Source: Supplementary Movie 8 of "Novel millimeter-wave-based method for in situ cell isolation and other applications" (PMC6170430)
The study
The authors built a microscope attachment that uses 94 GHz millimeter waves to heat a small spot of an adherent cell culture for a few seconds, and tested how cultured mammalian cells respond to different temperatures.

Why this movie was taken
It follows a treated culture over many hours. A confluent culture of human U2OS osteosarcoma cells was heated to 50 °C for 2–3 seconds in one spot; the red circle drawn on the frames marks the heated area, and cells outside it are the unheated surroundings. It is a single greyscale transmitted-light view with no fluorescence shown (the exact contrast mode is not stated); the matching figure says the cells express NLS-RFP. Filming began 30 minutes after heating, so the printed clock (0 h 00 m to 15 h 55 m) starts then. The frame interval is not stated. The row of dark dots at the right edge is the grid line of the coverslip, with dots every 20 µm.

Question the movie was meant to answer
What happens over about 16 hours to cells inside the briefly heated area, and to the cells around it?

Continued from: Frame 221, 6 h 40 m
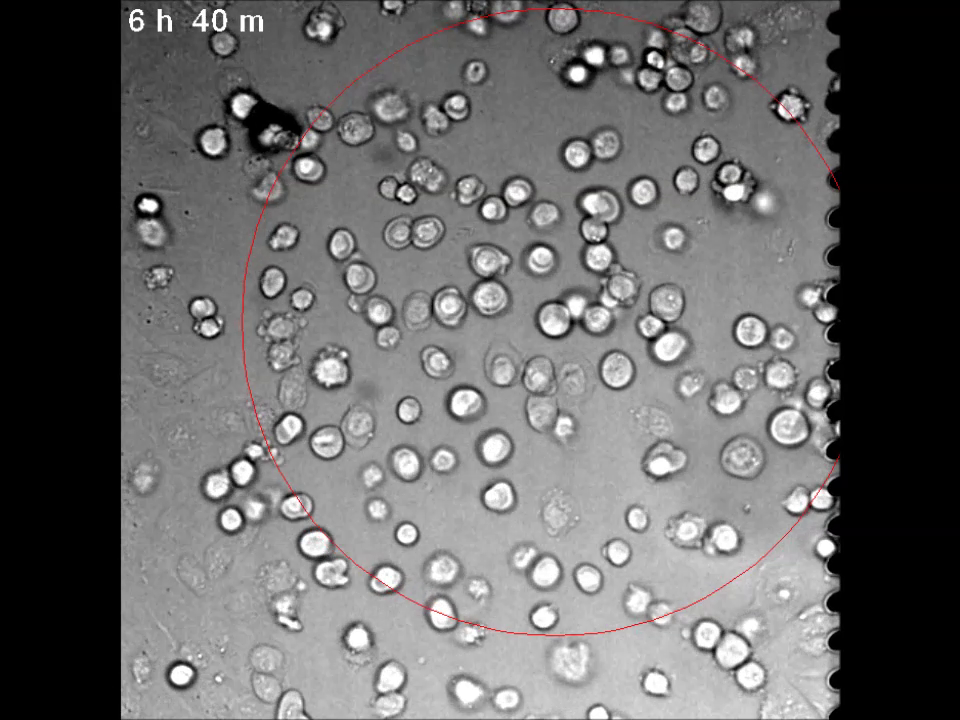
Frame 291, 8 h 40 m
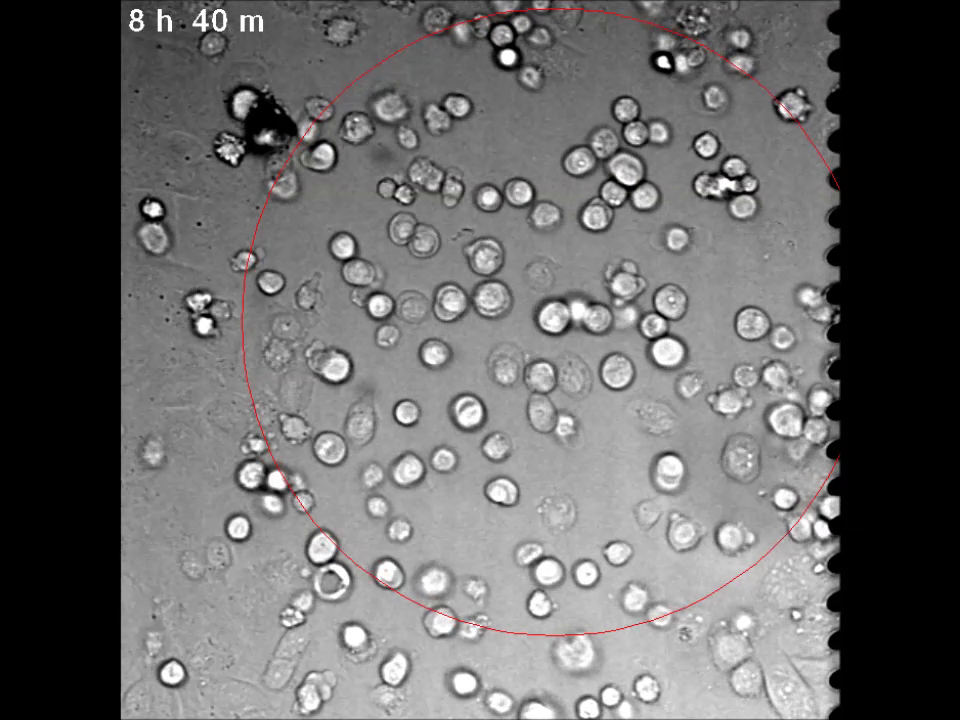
Recovery and death now run side by side. Outside the heated area, toward the lower right, cells that were refractile balls at 6 h 40 m flatten from about 8 h 00 m and are broad and polygonal by 8 h 40 m, beside a long spindle cell. This supports the survivors I suspected: they are probably rebuilding integrin adhesions and pushing out actin, so rounding there was reversible. Just inside the upper rim, the faint granular patch is again recognisable as a thin, flat cell by about 8 h 05 m. The rounded cells beside it move roughly 40 µm along the rim between 6 h 45 m and 8 h 35 m, probably carried by thin cells beneath, so the first newcomer has kept its place.

Just inside the lower-right rim, one ball becomes a pale triangle by 8 h 00 m and a blebbed cell gains a tapered edge; passive flattening remains possible.

Above the centre, a refractile ball instead dims from 7 h 20 m, is a pale disc by 7 h 40 m and a faint, granular ghost by 8 h 40 m. Gradual leakage is likely, so my claim that collapse takes minutes was too general. Near the lower-left rim, a lobed cell becomes a ring around a large cavity, possibly a swollen vacuole.

Other balls still reshape their blebs and lobes. The central gaps remain unfilled.

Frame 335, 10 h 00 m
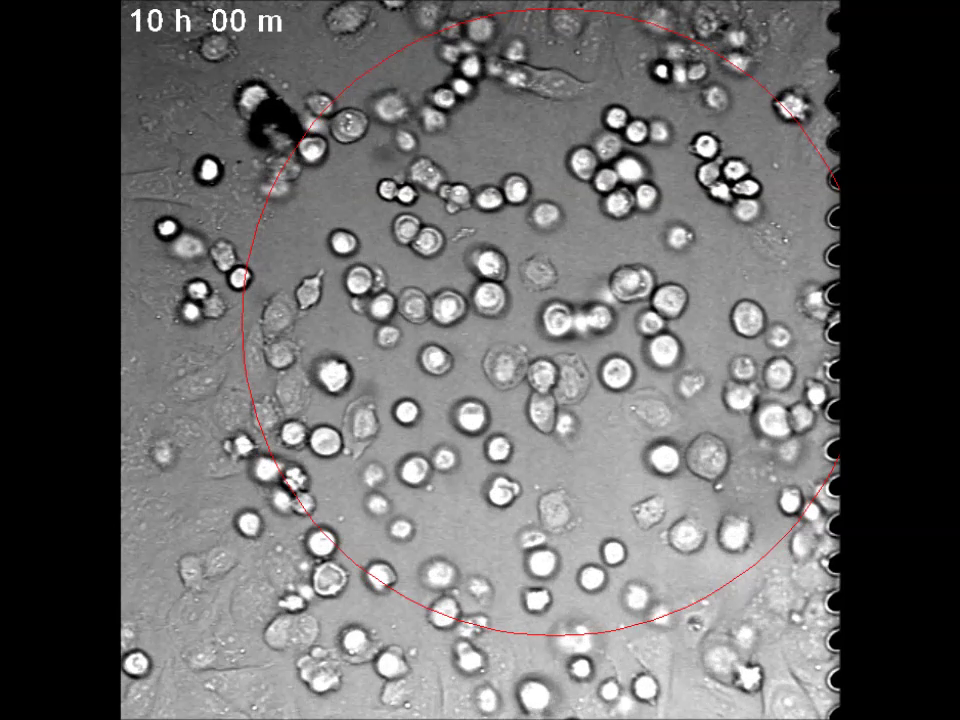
Spreading inside the heated area is now clear at the upper rim. The thin cell that has lain there regains a firm edge by about 9 h 15 m and draws out into a long tapered body pointing inward by 10 h 00 m, while other broad, flat cells with visible nuclei begin to cross the rim behind it from about 9 h 55 m. Actin protrusion and new integrin adhesions probably drive both. Because these cells lead in from the surrounding sheet, crawling in is more likely than re-spreading of heated cells.

Farther inside, toward the lower right, a broad flat cell shifts toward the centre by more than half its width while its neighbours barely move, which suggests crawling, though drift remains possible. The granular disc above the centre that I called a leaking ghost looks broader and angular, with a crisp margin, by 10 h 00 m, so it may be a cell re-attaching. Other pale cells near the centre also widen, so paleness probably marks flattening at least as often as death.

Most cells remain refractile balls, and the central gaps are still largely open.

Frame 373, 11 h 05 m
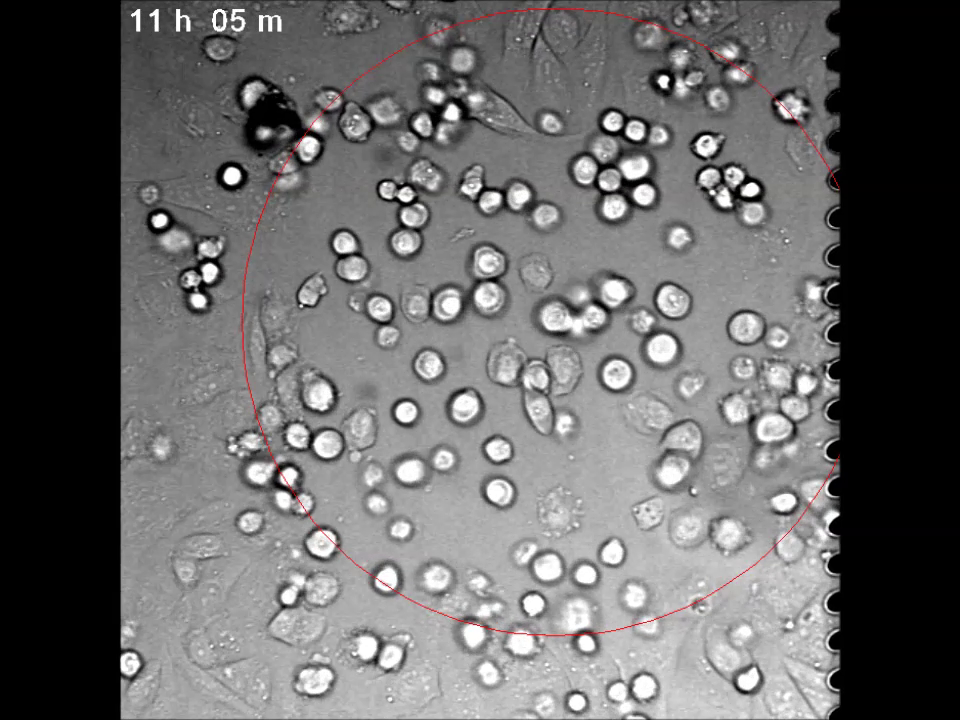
More neighbouring cells are now moving into the heated area from its upper rim. Broad, thin cells with pointed edges, just crossing the rim at 10 h 00 m, have their tips roughly 40 µm inside the circle by 11 h 00 m. Actin-driven protrusion and new integrin adhesions probably carry them into open substrate, although local re-spreading may contribute. The long tapered cell ahead of them extends a fine process farther inward, a slender flat cell lengthens along the left rim, and a thin granular cell seems to lie inside the lower-right rim by the end, so refilling starts at the edges.

Injury continues inside. Below the centre, a flat granular cell, fringed with small beads on and off for hours, keeps its fringe through most of this hour, probably because its margin is fragmenting, though retraction beads could look similar. The disc above the centre does not spread further, so its re-attachment stays doubtful.

Near the centre, one oval lengthens into a spindle, a possible survivor. Most other central cells remain rounded, and the gaps there stay open.

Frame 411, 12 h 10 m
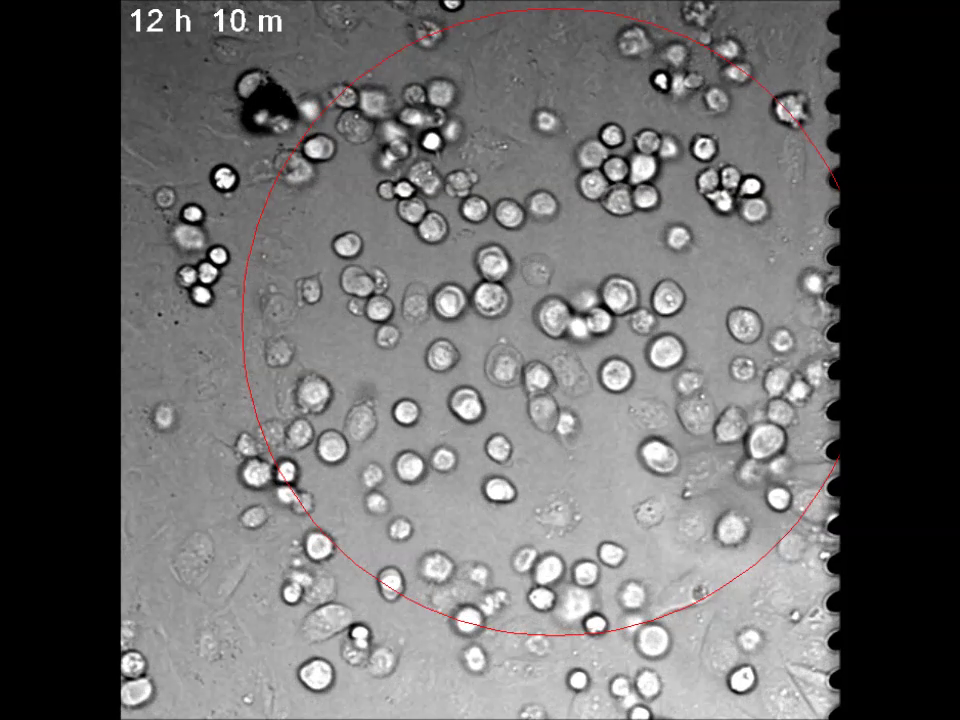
The newcomers at the upper rim hold their ground, spread so thinly that they are hard to see. The long tapered cell keeps a crisp edge until about 11 h 20 m, is a broad, faint, granular patch by 11 h 40 m, and shows a sharp tapered margin again at 12 h 00 m; a membrane that had failed would not be expected to recover its edge. Nuclei and pointed borders of its broad neighbours are also visible at 11 h 50 m to 12 h 00 m. The fading of all of them, strongest at 12 h 10 m, goes with a softer focus rather than with retreat.

Shape recovery near the centre is reversible: the spindle I called a possible survivor shortens to an oval, probably as its adhesions release. Above and left of centre, a crumpled cell smooths into a ball by 11 h 40 m, then becomes lobed by 12 h 00 m, so its cortex probably still contracts.

Just outside the lower rim, a flat cell rounds between 11 h 40 m and 12 h 10 m; this could be delayed heat injury or mitotic rounding. The central gaps remain open.

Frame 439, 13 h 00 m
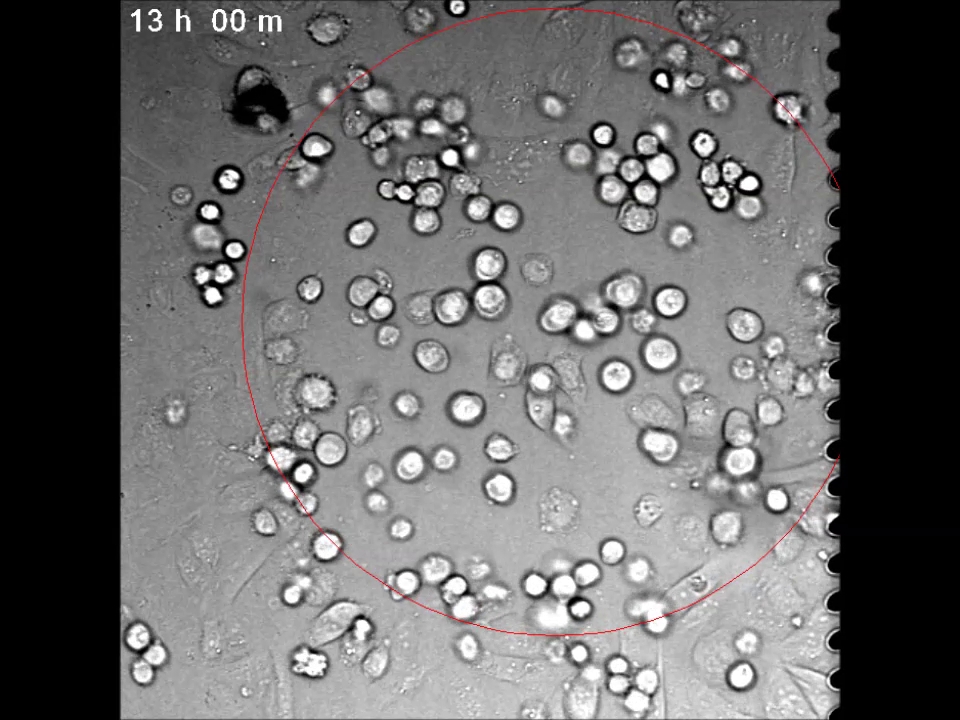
Neighbouring cells continue to refill the upper edge of the heated area. Thin, stretched cells with nuclei are clear at the upper rim by 12 h 20 m. By 12 h 45 m a faint curved boundary lies roughly 65 µm inside the circle, beside the granular centre of the thinly spread tapered cell; it is probably the edge of a very thin lamella, pushed out by actin and held by new integrin adhesions. A long flat cell also spans the lower-right rim.

Death may still occur outside the circle: below and left of it, a smooth ball becomes a cluster of lobes by 12 h 20 m and stays that way, which suggests apoptotic fragmentation.

Near the centre, a pale cell becomes angular and its oval neighbour tapers, so some adhesion there may persist. One ball drifts into the upper-right cluster, probably weakly held. The centre itself remains unfilled.

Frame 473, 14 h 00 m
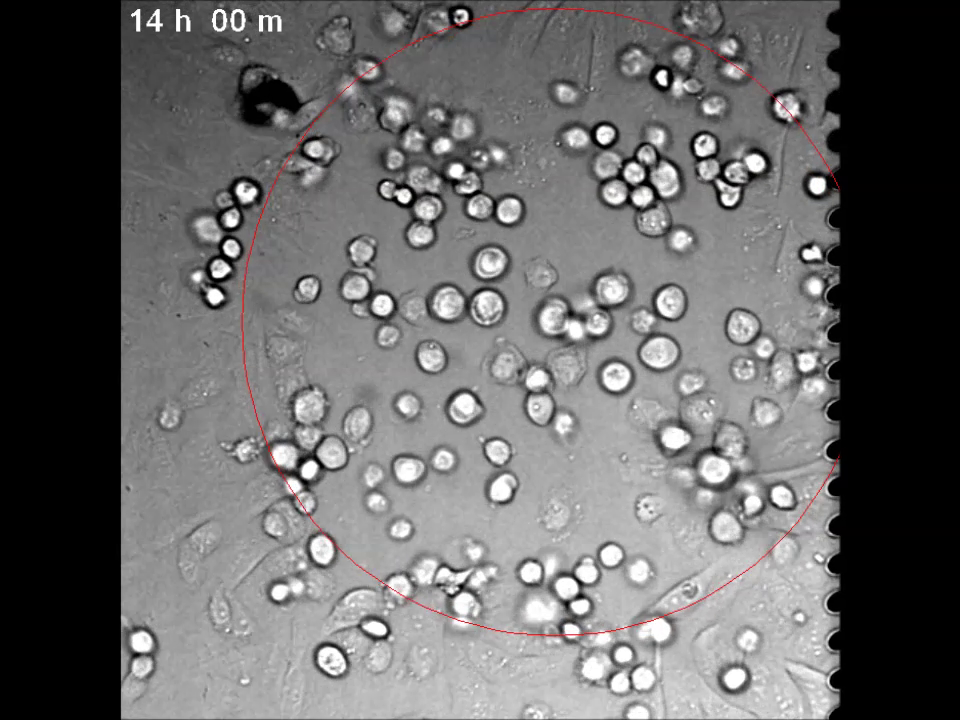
Some strongly blebbing cells are not yet committed to death. Outside the circle, below and to its left, the ball I read as apoptotic fragmentation stays lobed until about 13 h 20 m, then draws its lobes back together from 13 h 30 m and is a smooth oval by 13 h 50 m. Apoptotic bodies would not be expected to fuse again, so that reading was wrong; its actin cortex probably rebuilt beneath the blebs and pulled them in. Nearby flat cells gain clearer outlines, consistent with continued spreading.

Below the centre, another ball pushes out and reshapes lobes throughout the hour, so its cortex is probably still powered. A pale central cell remains broad and angular, but its oval neighbour loses its taper, showing how unstable adhesion is there.

At the lower-right rim, the long flat cell persists, and rounded cells above it shift toward the centre, perhaps carried by thin cells beneath or merely drifting. The centre remains unfilled.

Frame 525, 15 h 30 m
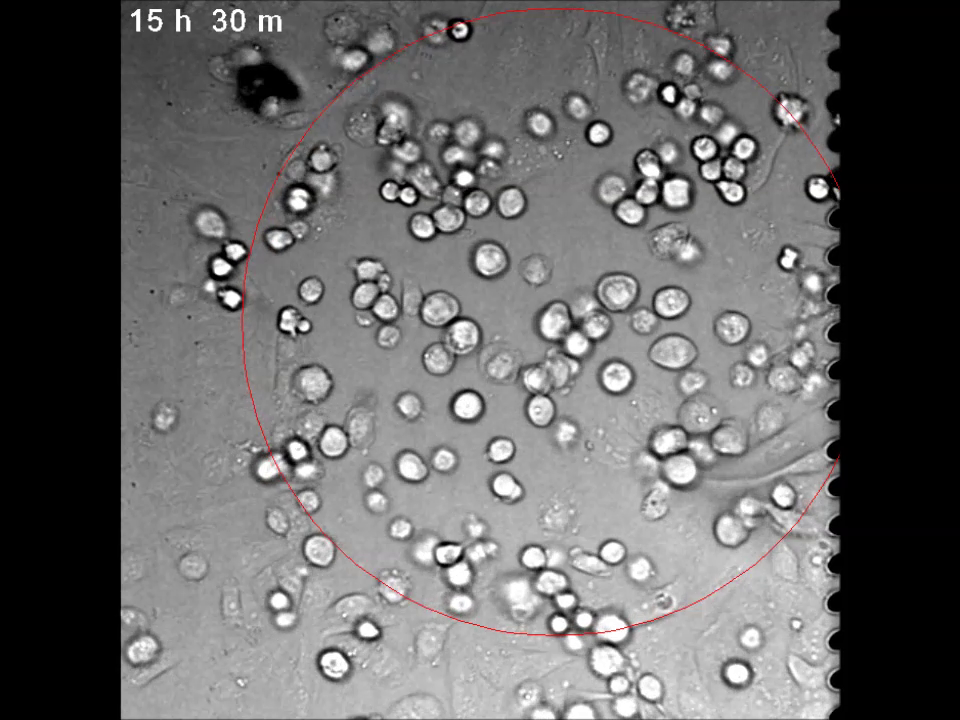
Rounded cells in the heated area can still re-attach 16 hours after heating, with mixed success. Right of centre, a ball becomes angular by 14 h 30 m and pointed around 15 h 00 m, then is a blunt oval again by 15 h 30 m. Actin protrusion probably formed brief integrin contacts that tension pulled loose. A larger oval just below it does better: it lengthens and grows tapered ends by 15 h 00 m and keeps them at 15 h 30 m, which suggests lasting adhesion at opposite ends. The broad angular cell I noted at the centre narrows against its neighbour. Below the upper-right cluster, another cell flattens by about 14 h 30 m and stays thin and granular.

Refilling continues from the lower-right rim, where thin, stretched cells reach farther inward beneath or beside rounded cells, which shift with them; this favours carrying over random drift. The long flat cell farther down loses its clear outline, so it may have retracted or thinned.

Just inside the left rim, a fringed cell becomes a ball by 14 h 45 m and is several lobes from about 15 h 15 m, suggesting apoptosis, though blebbing after division is possible. The centre remains unfilled.

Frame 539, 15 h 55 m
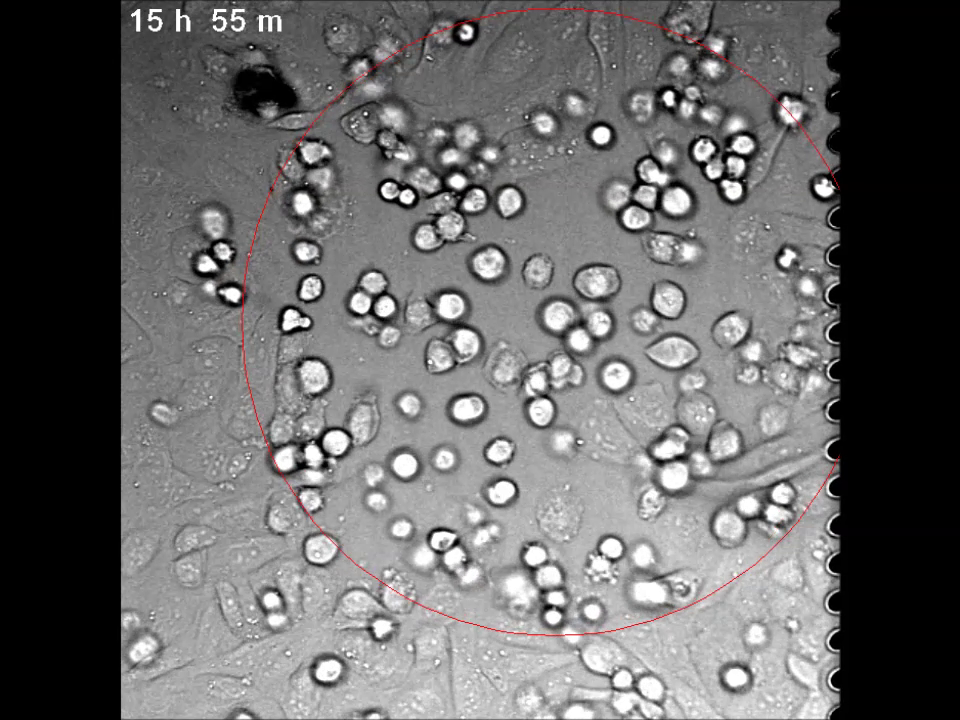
Living neighbours have almost closed the surrounding sheet and now reach well into the heated area, while the cells there remain mostly rounded. With focus changed from 15 h 40 m, broad, thin cells with visible nuclei can be seen inside the upper rim and extending from the lower right past the rounded clusters almost to the centre. Much of this was probably already there but too thin to see. These cells are likely crawling on actin-rich lamellae beneath loosely held balls.

Heated cells still diverge. Right of centre, the larger oval keeps its two tapered ends throughout, suggesting renewed adhesion, and the cell above it that had gone blunt is pointed again around 15 h 45 m to 15 h 50 m, so I was too quick to say it had lost its grip. The pale cell at the centre spreads by 15 h 45 m, then crumples by 15 h 55 m. Near the lower rim, a cell that was flat at 15 h 30 m draws into a compact body by 15 h 40 m and is covered in small blebs by 15 h 55 m, consistent with apoptosis. Even after 16 hours, then, delayed death, attempted recovery and replacement by neighbours probably overlap.

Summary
U2OS cells stay spread by balancing integrin grip against actomyosin tension, and brief heating upset that balance for hours. At 0 h 00 m, cells in the middle of the heated area were still flat and angular, while those near the rim and many outside were contracted and blebbed. Rounding then spread inward, with each cell giving way at its own time, and by 2 h 45 m most heated cells were ovals or balls. From then on many kept reshaping lobes and blebs, which probably requires ATP and working myosin. Single balls abruptly became small, pale and still, suggesting membrane failure (2 h 05 m, 4 h 05 m, 4 h 50 m, 5 h 20 m and 5 h 55 m, for example), and a few cells re-spread, mostly briefly. Outside, flat cells became more evident, and some balls flattened between about 8 h 00 m and 8 h 40 m. A first thin cell crossed the upper rim between about 5 h 10 m and 5 h 35 m, several more followed from about 10 h 00 m, and others came later from the lower right. By 15 h 55 m a nearly continuous sheet surrounded an area still occupied mainly by rounded cells.

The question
The movie answers this partly. Inside the circle, most cells lose their spread shape within about three hours (0 h 00 m versus 2 h 45 m) and remain rounded at 5 h 45 m, 12 h 10 m and 15 h 55 m; only a few show attempted re-attachment. Outside, cells are also strongly blebbed at first, but flat cells come to dominate, and neighbours extend into the circle from the top (front roughly 65 µm inside at 12 h 45 m, in a circle about 320 µm wide) and from the lower right. The centre is not fully refilled. Without a viability marker, the movie cannot say how many heated cells died or by which route; the study's separate end-point viability assay addresses that. Without an unheated control, it cannot explain the early blebbing outside. Newcomers are so thin that focus changes hide them at times, so entry may have begun even earlier.

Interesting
1. The middle of the heated area kept its shape longest, while rim and outside cells blebbed first (0 h 00 m). The pattern is clear; its cause is not. Milder heating may trigger contraction while stronger heating temporarily stiffens or de-energises cells. Local temperature mapping, ATP sensors and phospho-myosin staining could test this.

2. Rounded cells reshaped lobes for hours, and one blebbed cell outside became smooth again (13 h 20 m to 13 h 50 m), yet others lost their refractility within five minutes in mid-contraction (4 h 00 m to 4 h 05 m). I am confident that blebbing was reversible in the first case, less so that rounded cells in general were viable. Caspase and permeability dyes, ROCK inhibition, and replating could separate prolonged dying from survivable loss of adhesion.

3. Thin cells seem to enter beneath or beside rounded cells, which stay rather than being cleared and shift with them (5 h 10 m to 8 h 35 m at the upper rim, 14 h 00 m to 15 h 55 m at the lower right). Refilling may therefore not need an empty surface. I am moderately sure, since overlap is hard to judge in one focal plane. Differently labelled neighbours, imaged in three dimensions, would distinguish invasion from local re-spreading.

